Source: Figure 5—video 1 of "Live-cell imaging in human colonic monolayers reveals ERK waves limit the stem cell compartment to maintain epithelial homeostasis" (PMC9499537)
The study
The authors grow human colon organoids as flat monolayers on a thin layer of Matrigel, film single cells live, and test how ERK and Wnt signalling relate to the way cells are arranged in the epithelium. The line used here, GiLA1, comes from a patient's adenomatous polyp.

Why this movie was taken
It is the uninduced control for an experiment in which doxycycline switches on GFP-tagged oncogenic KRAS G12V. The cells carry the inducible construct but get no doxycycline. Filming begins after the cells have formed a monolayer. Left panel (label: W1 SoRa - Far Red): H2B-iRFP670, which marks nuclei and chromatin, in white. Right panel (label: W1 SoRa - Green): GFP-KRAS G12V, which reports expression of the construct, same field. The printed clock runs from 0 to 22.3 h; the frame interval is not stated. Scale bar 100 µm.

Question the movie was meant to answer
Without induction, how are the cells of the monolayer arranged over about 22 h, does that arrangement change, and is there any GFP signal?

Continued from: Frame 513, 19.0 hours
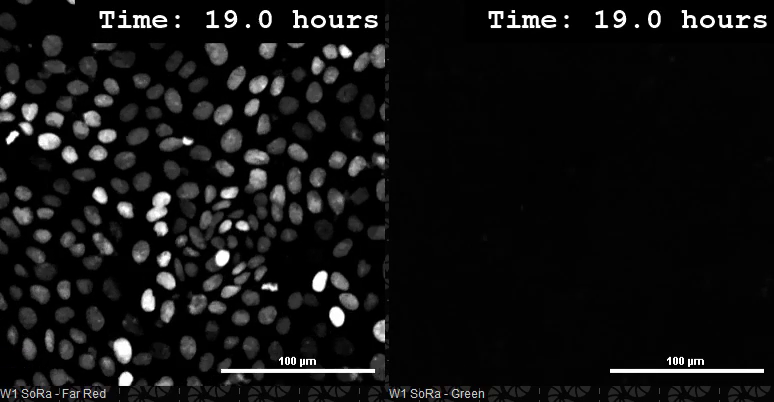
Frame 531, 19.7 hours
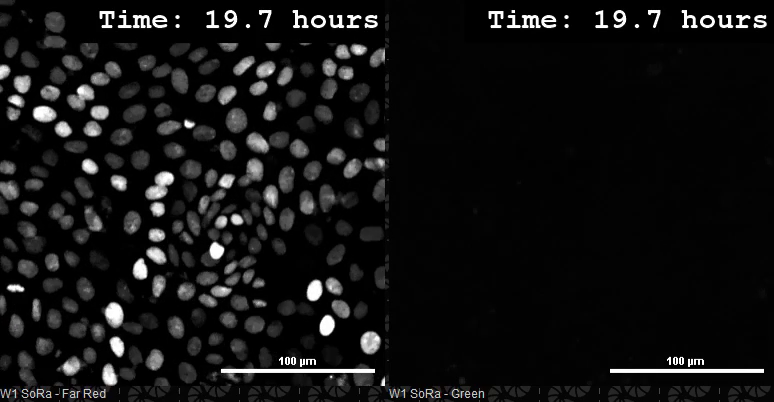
The uninduced sheet finishes its latest mitoses while its cells circulate around the packed centre. The cell at the right of that crowd split perpendicular to its plate by 19.3 h. Its chromatid sets, then about 10 µm apart, now lie roughly 13 µm apart as small nuclei within the sheet. The left-edge plate was replaced by a compact mass and then a dimmer, textured nucleus, probably one decondensing daughter with its sister outside the field. Below it, a nucleus that turned grainy by 19.3 h now holds an edge-on metaphase plate. The coarse nucleus at the crowd's lower margin has not condensed further, which weakens the earlier prophase reading.

Left-side cells moved about 17–24 µm upward, upper-central cells up and slightly right, and lower-right cells 7–10 µm down and left, while a central cell moved only about 6 µm. This resembles a slow swirl, probably from cells pulling on neighbours through junctions, rather than simple convergence on the centre. The dense apoptotic-looking body persists. One of the two sister nuclei now brightens slightly in the GFP channel; no cell shows a membrane pattern, so GFP-KRAS expression remains unproven.

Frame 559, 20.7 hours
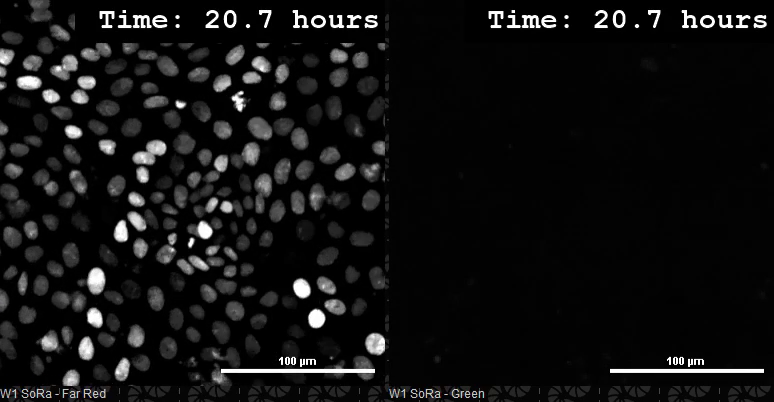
The uninduced sheet keeps dividing, including inside its crowded centre, which keeps compacting: about 20 small nuclei now lie within 30 µm of its middle, against 17 an hour or so ago. Near the crowd's lower margin, an oval nucleus still intact at 20.0 h was replaced by an edge-on metaphase plate by 20.3 h. A bright chromatin bar and a dimmer set now lie about 12 µm apart across that plate's axis, probably anaphase, with the dimmer set partly out of focus. Crowding again does not block mitosis. A large upper-central nucleus turned grainy by 20.3 h and is now a scattered chromosome cluster, so its envelope has probably broken down in prometaphase. The left-edge plate gave way to a small, dim nucleus, probably one daughter; its sister is not clear.

Left-side cells moved about 22–25 µm up and left, and the centre now follows by about 15 µm, while right-side cells moved only 3–9 µm. The earlier swirl thus has no fixed hub: the crowd is carried along in a sheared flow. The dense apoptotic-looking body persists. The sister nucleus with faint GFP-channel signal keeps brightening while its H2B changes little, still with a nuclear rather than membrane pattern.

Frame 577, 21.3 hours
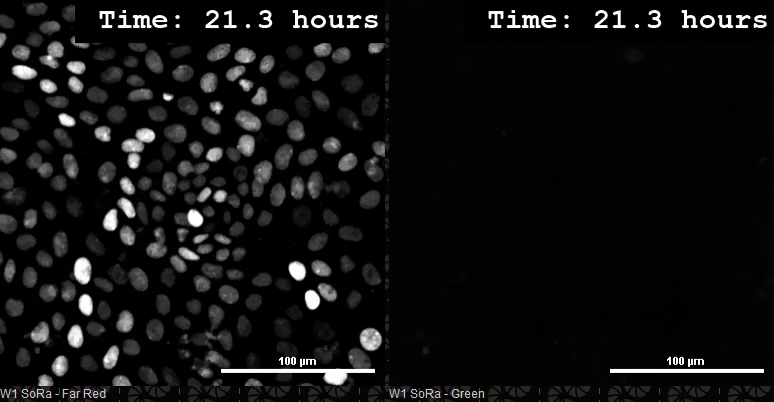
The uninduced sheet completes two more planar divisions. The upper-central prometaphase cell aligned its chromosomes into an edge-on plate about 13 µm long by 21.0 h. By 21.3 h it had two grainy chromatin sets about 25 µm apart, nearly perpendicular to that plate, so alignment and separation together took roughly 40 minutes. In the crowd, the bar and its dimmer partner lost their intense condensation and lie about 15 µm apart, which supports anaphase and shows again that a crowded cell can finish dividing.

Most cells moved 5–13 µm upward, many also leftward. The left side and the crowd now advance at similar rates, so the shear there eased, though shared drift may contribute. A bright lower-right pair rose about 12 µm, outpacing cells above it, so tissue there is probably being compressed. The dense apoptotic-looking body persists.

No clear GFP-KRAS expression appears. The faint GFP-channel patch still fills one nucleus, which is one of the two sisters from the 5.7 h anaphase. A signal that fades and returns in one lineage and stays nuclear fits autofluorescence, or minimal leak of a soluble GFP fragment, better than KRAS at the membrane.

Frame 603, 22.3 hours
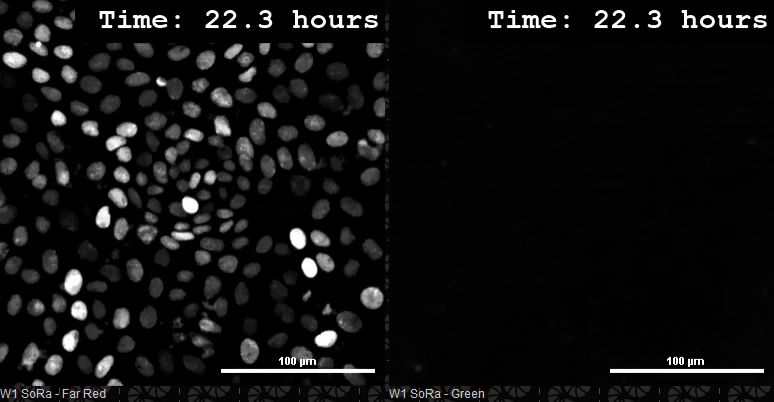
The uninduced sheet ends the movie still dividing and flowing, with a compact patch of cells near its centre. About 20 small nuclei, many slender and set in arcs, lie within 30 µm of the patch's middle, against about 12 at 12.0 h, and they remain roughly 40% smaller than their surroundings. At lower right, a dim nucleus gave way to a scattered prometaphase cluster by 21.7 h, its chromosomes formed an edge-on plate by 22.0 h, and two compact sets now lie about 15 µm apart, nearly perpendicular to that plate. One upper-central daughter has filled out as a rounded, textured nucleus.

Shear has returned: right-side cells rose about 16–27 µm and the crowd about 9 µm, while lower-left cells reversed and moved 5–10 µm down and left. Shared drift cannot explain opposite paths. Slender nuclei along the crowd's lower margin lie parallel, perhaps flattened by pushing from below.

The dense apoptotic-looking body persists as a crescent beside a dim nucleus. GFP-KRAS shows no clear expression; the marked sister nucleus was carried under the clock label. Without induction, cells thus keep rearranging and gather into a compact patch, while the sheet stays essentially one layer.

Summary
Human adenoma cells, uninduced for KRAS G12V, form a sheet that stays essentially one layer while its cells divide, die, change neighbours and gather into a compact patch. Mitoses recur throughout. Cells commonly condensed, aligned and separated their chromosomes within about an hour, and most clear anaphases (2.7, 6.0, 18.3, 22.3 h) placed both daughters in the sheet. Nuclei in the field rose from about 130 to about 200, through division and inflow. Some nuclei condensed or fragmented, probably by apoptosis (6.7–9 h). Regional flow went mainly upward at first, then diverged (5.7 h), sheared with left-side cells reversing (15.7 h), and circulated around the packed centre (19.7 h). Opposed paths exclude drift as the sole cause; crawling, crowding pressure and junctional pulling are plausible drivers. The sparse upper region of 0 h was displaced and partly filled. A patch of small nuclei entered near the lower edge by 9.3 h, moved to the centre and tightened: nuclei within 30 µm of its middle rose from about 12 (12.0 h) to 17 (17.3 h) and 20 (20.7–22.3 h).

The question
Without induction, the arrangement does change: an uneven single layer reorganises into a compact, partly whorled patch of small nuclei surrounded by larger, more widely spaced ones. The patch was already partly dense when it came into view, so its origin is not seen, but its further tightening is, helped by several mitoses inside it (15.0, 17.3, 20.7 h). The sheet did not break up or pile up broadly. GFP shows no clear KRAS G12V expression; one lineage carries a faint nuclear signal. In the study's induced movie, GFP outlines cell borders strongly, nuclei stay large and sparse, and no such patch forms. That fits KRAS preventing it, but two single fields with different starting densities cannot prove this. Nuclei alone also hide cell borders, height and identity.

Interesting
1. Patch nuclei cover about 60 µm², against about 105 µm² around them, yet their cells keep dividing. In mouse intestinal monolayers on thin Matrigel, packed Lgr5-positive, proliferating foci sit among non-dividing, differentiated cells [PMC6625996], so this may be a stem-like cluster. The patch is clear; its identity is a guess. LGR5 or Wnt reporters, differentiation markers and z-stacks would test it.

2. One nucleus condensed at about 6.7 h without dividing, and its dense chromatin travelled with the sheet for over 15 h, becoming a crescent beside a dim nucleus from about 12.3 h. Neighbours may engulf apoptotic remains but digest them slowly. Persistence is secure, engulfment weak. Membrane, caspase and lysosome markers in 3D would test this.

3. A faint GFP-channel signal filled one nucleus at 4.3–4.7 h, left its chromosomes in mitosis, appeared in both daughters by 6.0 h, peaked at 8.0 h, vanished by about 11 h, returned at 13.7–15.7 h and brightened in one sister at 19.7–21.7 h. H2B stayed steady through the first fade, so focus and bleed-through do not explain it. Lineage inheritance is well supported; its source is not. Nuclear shape is unexpected for membrane-bound KRAS, so autofluorescence or a soluble leak product is likelier. Cells lacking the construct, spectral imaging and GFP-RNA detection would distinguish these.

